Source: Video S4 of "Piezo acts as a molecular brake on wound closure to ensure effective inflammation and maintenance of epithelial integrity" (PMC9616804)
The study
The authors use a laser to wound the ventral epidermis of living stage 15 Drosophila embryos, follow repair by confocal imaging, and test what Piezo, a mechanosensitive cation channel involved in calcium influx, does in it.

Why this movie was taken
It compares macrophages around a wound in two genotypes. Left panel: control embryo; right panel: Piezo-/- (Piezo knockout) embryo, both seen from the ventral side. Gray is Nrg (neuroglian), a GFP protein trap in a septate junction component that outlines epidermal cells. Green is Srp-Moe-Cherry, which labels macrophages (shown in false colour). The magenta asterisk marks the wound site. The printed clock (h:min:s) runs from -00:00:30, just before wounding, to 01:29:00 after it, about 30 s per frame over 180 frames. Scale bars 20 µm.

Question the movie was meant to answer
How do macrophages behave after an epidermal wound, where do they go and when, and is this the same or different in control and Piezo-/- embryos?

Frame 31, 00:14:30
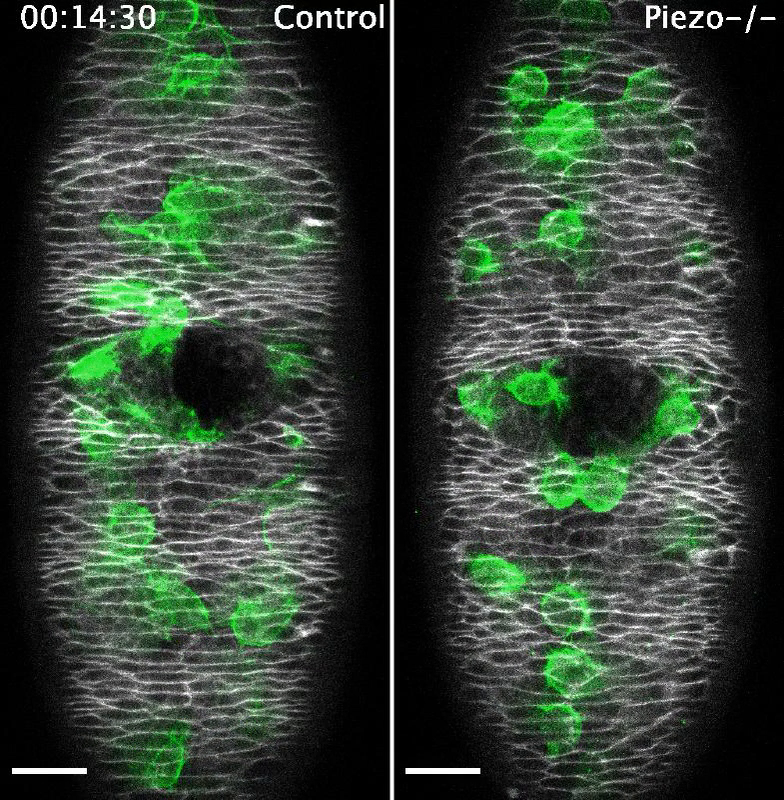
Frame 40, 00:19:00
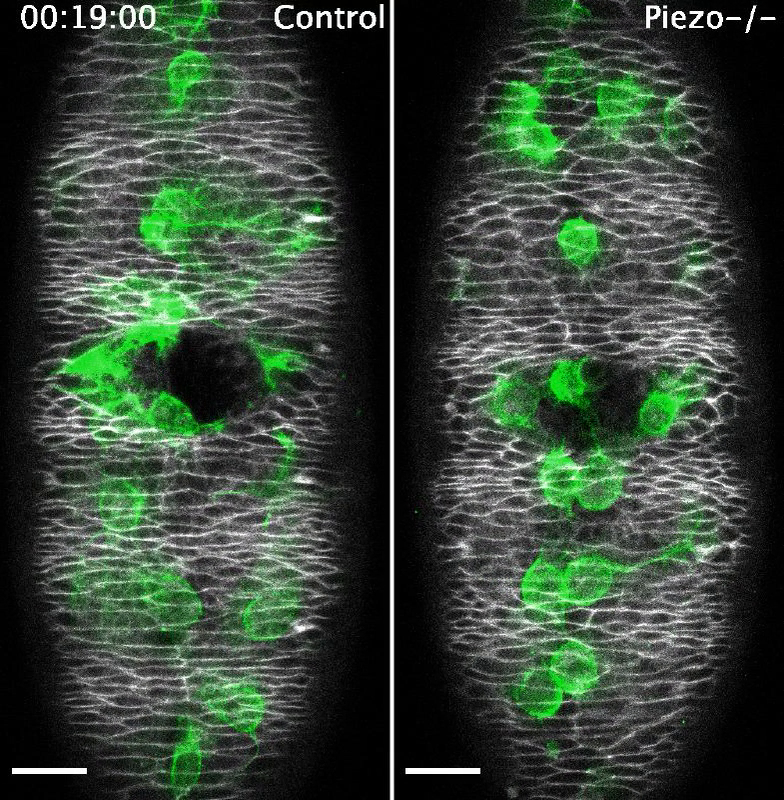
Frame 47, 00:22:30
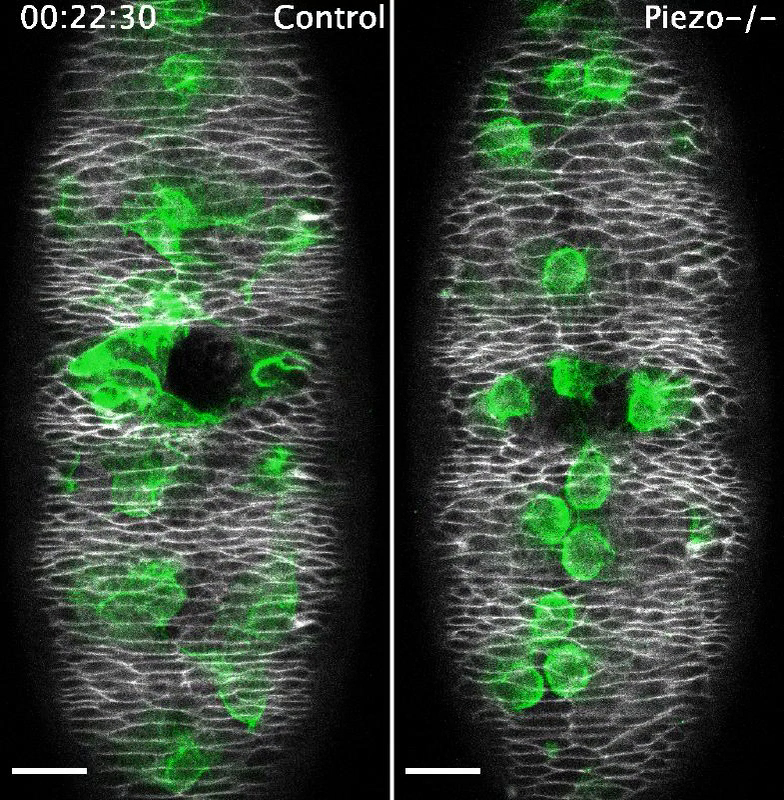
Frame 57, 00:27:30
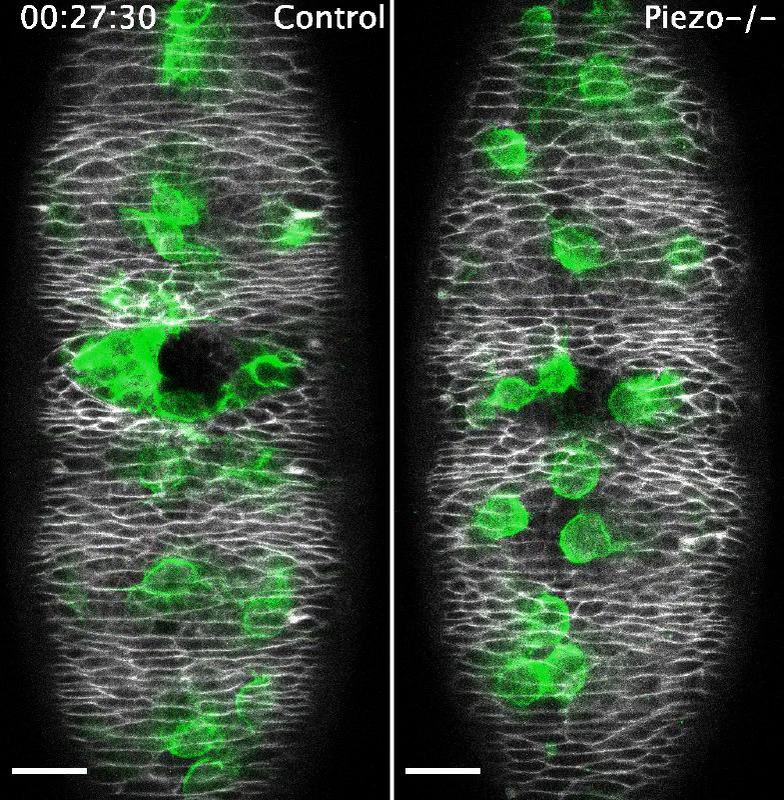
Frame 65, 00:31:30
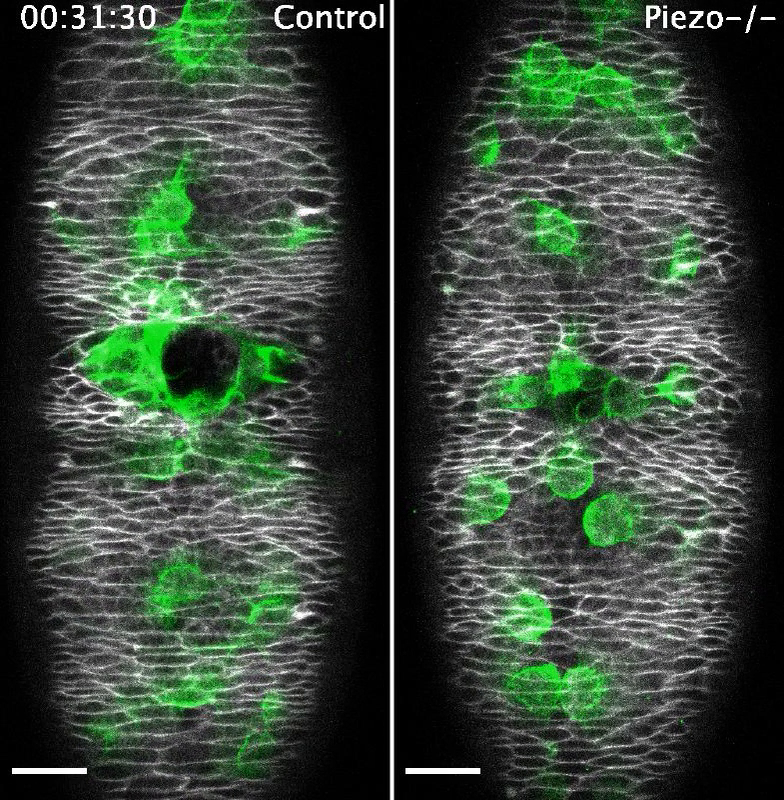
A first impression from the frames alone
The wound-associated macrophage response is smaller without Piezo, although its onset is not delayed. In both embryos macrophages begin approaching by 00:06:00 and border the wound by 00:14:30. Control macrophages then build a nearly continuous sheet (notes: up to about 950 µm²), whereas the mutant keeps a few discrete cells (at most about 620 µm²). Normal timing with a smaller response would fit a weaker attractant or earlier loss of open wound (inference). Area mixes cell number with spreading, and the control began with more macrophage signal in view.

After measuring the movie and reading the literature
Fewer macrophages gather at wounds without Piezo
In the one mutant fly embryo filmed, lacking the channel Piezo, immune cells reached a skin wound about as promptly as in the one normal embryo but covered less of it, and the paper already reports fewer recruited cells.

Two limits come first. The movie holds one embryo of each genotype, and the cause cannot be tested in it: nothing here restores calcium or ROS, and macrophages in the control sheet cannot be counted. Within those limits the observation holds, and its main part is the result the movie was published to show.

Macrophages gather at both wounds at similar times. In an ellipse following the wound, area reaches 300 µm² at frame 28 in both and 400 µm² at frames 32 (control) and 31 (mutant). The control had macrophages at the wound from the start, so it reached 200 µm² earlier, at frame 17 against 24. Counted as gain over that baseline, 200 µm² comes at frame 30 in the control and 25 in the mutant. There is no clear delay.

The control then builds a near-continuous sheet while the mutant keeps about three or four rounded cells. Inside the wound, area is 256 and 255 µm² at 14.5 min, and 596 and 207 µm² at frame 48. The split falls between about 15 and 23 min, depending on region and threshold. Peak area in the ellipse is 735 against 484 µm², but the gains are closer, 609 against 475.

The mutant wound also closes faster, so part of the gap is lost wound. At wounds near 490 µm² macrophages cover 0.32 of the mutant, against about 0.65 in the control at 602 and 386 µm². At a low threshold the smaller mutant wound at frame 74 comes closer to the control, 0.70 against 0.84.

No other movie can repeat this: Video S1 is the same pair without macrophages, and S2 and S3 do not label them.

The paper states the reduction in this movie's legend and counts about 8 against 4.7 macrophages at half closure in 10 embryos per genotype, with equal totals and speeds. It explains this by lower epidermal calcium and ROS; PMCA knockdown restores ROS, but no recruitment rescue is reported. Earlier work cut recruitment by damping the calcium flash, and later work treats H2O2 as a priming signal.

Only the timing on the clock is not plotted in the paper. It rests on one pair with unequal starts. Nuclear counts per wound area, in wounds with equalised closure, would settle it.

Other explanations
1. Faster closure removes space and time for recruitment. For: similar gains until about 18 min; mutant wound 1,107 to 249 µm² from frame 31 to 74, control 1,219 to 900. Against: lower cover at matched area (threshold 60), and paper counts lower at matched percent closure (4.4 v 6.7 at 25%, 4.7 v 8 at 50%). Mutants reach a given percent sooner, so that alignment leaves time unmatched; combining plots 1C and 3J, at about 20-24 min counts are about 6.7 control and 4.7 mutant (read from plots; inference). Sole cause about 15%; contributor about 60%.

2. Local starting difference in this control. For: 126 v 10 µm² at frame 10; removing it cuts the peak ratio from 1.5 to 1.3. Against: distant area equal here, totals equal in the paper. Sole cause about 5%; it inflates this pair.

3. Spreading rather than number. Control cells form a thin sheet in which I could not count cells; the mutant shows about 3-4 rounded cells at frames 40-57. Against: the paper's counts differ. Sole cause about 5%.

4. Piezo acting inside macrophages. The knockout is whole-animal and I found no macrophage-specific test in the paper. Equal speed argues against a motility defect, not a sensing defect. About 10%.

5. Display gain or focus. Disfavoured by equal distant-cell brightness, but mutant cells under the closing wound are dimmer (median 81 v 108 at frame 120), so depth may lower the late mutant values. Under 5% as main cause.

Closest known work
Nearest: PMC9616804 (source, opened). Same movie and result, counted in 10 embryos per genotype. Left as new: only that this pair shows no clear delay on clock time, which the paper does not plot.

PMC3629559 (opened at passages): damping the calcium flash with thapsigargin or EGTA cut hemocytes at wounds at 20 min to 55% or 72% of control; trpm mutants also reduced; DUOX lacking its EF hands failed to restore recruitment. Same kind of effect and mechanism; different gene, nuclear counts.

PMC12254109 (opened at passages): epidermal Mcr knockdown suppresses recruitment; proposes H2O2 as a priming signal rather than the attractant, so 'weaker attractant' is better put as 'weaker damage signal'. No Piezo passage returned.

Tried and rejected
Automatic wound segmentation on Nrg leaked at the flanks of the control, so outlines were drawn by hand and their sensitivity tested. A dark-hole area measure was rejected because debris and macrophages fill part of the wound. Counting cells in the control sheet was tried by eye on enlarged frames and abandoned: borders are not resolved and there is no nuclear marker. Video S1 was rejected as a replicate: same pair. A search for Piezo with wound inflammation returned only the source as a direct match.

